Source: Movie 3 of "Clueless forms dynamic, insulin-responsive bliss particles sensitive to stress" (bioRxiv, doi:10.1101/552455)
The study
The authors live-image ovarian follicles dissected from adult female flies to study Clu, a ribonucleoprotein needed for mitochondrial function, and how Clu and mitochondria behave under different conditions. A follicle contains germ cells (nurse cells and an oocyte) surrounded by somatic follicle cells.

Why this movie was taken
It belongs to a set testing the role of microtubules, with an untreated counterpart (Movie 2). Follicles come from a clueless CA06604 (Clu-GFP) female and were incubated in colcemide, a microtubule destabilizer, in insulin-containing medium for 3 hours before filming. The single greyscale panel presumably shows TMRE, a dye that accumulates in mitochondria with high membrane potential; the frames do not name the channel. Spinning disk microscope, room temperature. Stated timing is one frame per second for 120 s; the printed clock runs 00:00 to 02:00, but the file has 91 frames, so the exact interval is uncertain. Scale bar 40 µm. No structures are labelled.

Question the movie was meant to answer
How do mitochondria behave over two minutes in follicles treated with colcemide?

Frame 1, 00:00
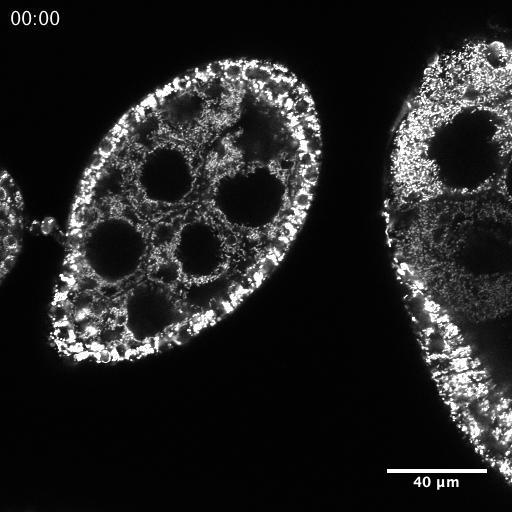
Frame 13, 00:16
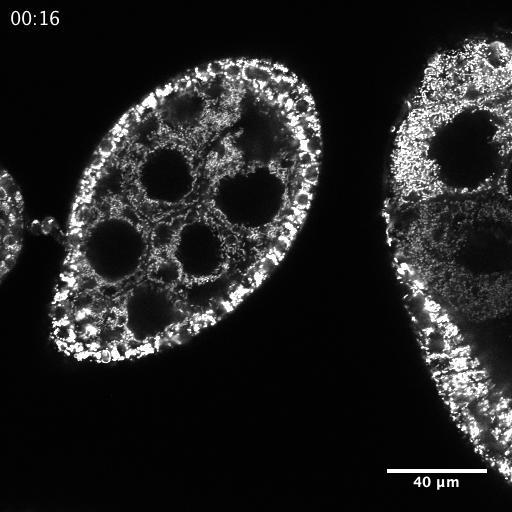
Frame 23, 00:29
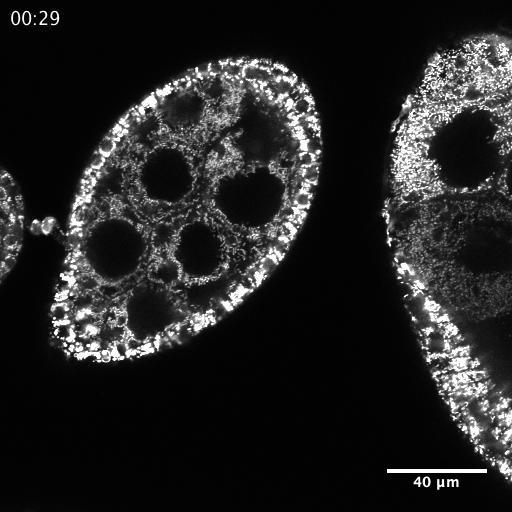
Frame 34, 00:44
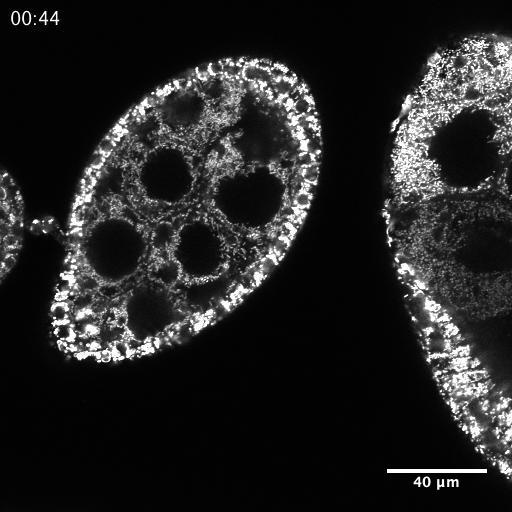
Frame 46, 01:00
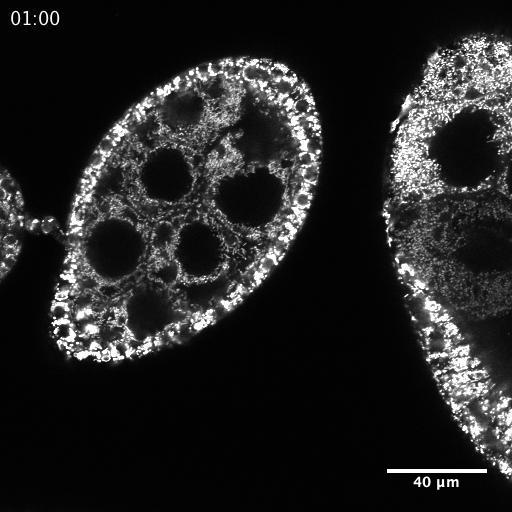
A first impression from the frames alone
Stalk cells switch repeatedly and reversibly between spotted and diffuse mitochondrial dye, with changing phase between the two. Seen: each body alternates between discrete spots and a filled, diffuse glow within a few seconds. The two bodies sometimes alternate, sometimes coincide (about 00:37) and sometimes fire alone (00:57, 01:07-01:19, 01:41, 01:49), with a quiet gap around 00:44-00:54. Known: a quenched potential dye gives a diffuse cell-wide flash when mitochondria depolarize and release it, and returns to spots on reuptake. Inference: mitochondria across a whole stalk cell depolarize and recover together on an irregular, cell-autonomous clock. A cell-wide trigger such as calcium, a permeability-transition event or light-driven ROS could do this. The background mentions no such excitability, and the cells recover many times. The dye identity is presumed, and focus movement of small bodies is not excluded.

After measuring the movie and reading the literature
Somatic ovary cells flicker; germ cells mostly steady
In dye-stained fly ovarian follicles, stalk and follicle cells repeatedly switch within seconds between spotted and diffuse mitochondrial dye, mostly each on its own timing, while the germ cells beside them stay nearly steady; the one colcemide-treated follicle measured flickered far less than three untreated ones.

The stalk flicker is real. Two rounded bodies alternate between fixed spots and a filled glow. Each shows five episodes above twice baseline, and their timing is not significantly correlated (rho 0.14). Neighbouring tissue varies by 1-3% and spots hold position, so lamp changes, drift or field-wide focus do not explain it. One correction matters: the spots persist and even brighten during the glow, and the left region overlaps a third cell.

The same behaviour is much commoner in untreated tissue. In Movie 2, follicle cells glow with a dark nucleus and then regain their spots. With one rule for abrupt rises in local diffuse signal, 39 of 43 cell-sized rim segments of the main follicle jump, as do 16 of 25 and 12 of 21 in two others, against 0 of 61, 0 of 11 and 1 of 6 germline blocks. A looser rule finds a few more germline jumps. In colcemide only 1 of 52 segments of the main follicle jumps in 50 frames, and 7 of 52 in all 91. Brightness matching and coarser time sampling do not remove the difference. So colcemide is not needed for flicker. Whether it reduces it is untested: there is one treated movie, with different dye loading and history, and its stalk, squamous and small-follicle cells still flash.

The mechanism is inferred, not shown. Total signal rises in 38 of 39 jumping segments, as release of quenched dye predicts, and nurse cells under peroxide show what the authors read as potential loss. But spot contrast falls in only 28 of 39 segments (11 of 16 and 6 of 12 elsewhere), and absolute spot brightness in only 14 of 39. My hand-picked cells had looked cleaner. I put reversible, mostly partial depolarization at about 70%; non-mitochondrial dye redistribution is the main rival.

The trigger is open. Unwashed TMRE disturbs these follicles, light is known to induce such flicker, and Movie 3 events increase late; Movie 2, however, flickers from the start with little trend. Calcium waves occur in this epithelium, but flicker here is at most weakly shared between adjacent segments.

The paper does not mention it in the passages searched; Fig. S2 G shows mixed diffuse and spotted follicle cells without comment, and Fig. 5 shows no TMRE. Reversible TMRM flicker is known. What remains new is the soma/germline contrast in this tissue and a possible colcemide effect. Deciding tests: lower dye and light, an uncoupler, a potential-independent marker, and replicate treated follicles.

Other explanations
1. Dye moving between quenched and unquenched compartments without mitochondrial potential loss, as in neurons at 2.5 µM TMRM. For: unsynchronised cytosolic glow, spots that do not dim in most segments. Against: spots visibly replaced by diffuse signal and restored in some Movie 2 cells; published oscillations were slow and late. About 18%.
2. Plasma-membrane potential or dye-transport swings. For: spots and cytosol rising together. Against: one-frame rise. Untested. About 6%.
3. Focus movement. For: no z-stack. Against: fixed spots, steady neighbours, visible nucleus, one cell at a time. About 4%.
4. Calcium as trigger (not exclusive of depolarization). For: calcium flux and waves in this epithelium. Against: waves spread; Movie 2 correlation of signal changes is weak at the adjacent segment (0.23, 0.11, 0.21) and about 0 beyond. The adjacent value can come from one cell spanning two segments, or weak coupling. About 20% as trigger.
5. Colcemide causing the flicker: not needed, since 3 of 3 untreated follicles flicker.

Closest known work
Nearest opened: PMC4244163, illumination of TMRM-stained mouse myotubes gives reversible potential flicker with dye efflux and reuptake, reduced by cyclosporin A. Same: reversible flicker. Differs: subcellular domains, non-quenching dye, other tissue.
PMC3587568 (opened): irregular, unsynchronised TMRM oscillations in neurons, not in glia beneath; cell-type restriction is therefore also precedented. Differs: slow, after 45-60 min, initial rise FCCP-insensitive.
PMC8330916 (opened): calcium flux in Drosophila follicle and nurse cells; different signal.
PMC5256068 (opened): nocodazole and colchicine lower potential in cancer cells through free tubulin; no flicker suppression reported in passages read.
PMC11370489 (opened): same lab, 50 nM TMRE in follicles; passages read concern particle speed.
PMC2813265, PMC7077512 (abstracts only): cell-wide synchronised potential oscillations in heart cells.
Left as new: this soma/germline contrast in Drosophila follicles, and a possible reduction under colcemide.

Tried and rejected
Went against my reading: stalk spots brighten rather than dim; the unselected contrast test is weaker than the hand-picked one (a check against 28); 1 of 6 germline blocks jumps in the upper-right follicle, and with a looser rule 3/61, 2/11 and 1/6 in Movie 2, so germline is nearly, not perfectly, quiet; Movie 3 epithelium is not silent (7/52, or 15/52 with the looser rule, over 91 frames). In Movie 3 rim signals correlate 0.2-0.36 out to three segments, but frame-to-frame changes do not (0.02-0.08), indicating slow shared drift.
Rejected methods: first kymograph for Movie 8 (H2O2 dye loss dominates; 97% of germline blocks exceed threshold); whole-frame event list (mostly slow local change). Upper Movie 2 follicles: first four frames dropped for a movement step; their rims are cut by the image edge, so some segments may not be epithelium.
Frame interval: using every second Movie 2 frame still gives 37 of 43 segments, so 1.0 against 1.3 s does not explain the difference. Pixel-level test at matched baseline agrees: rim 81% against 7%, germline 0.6% against 0%.

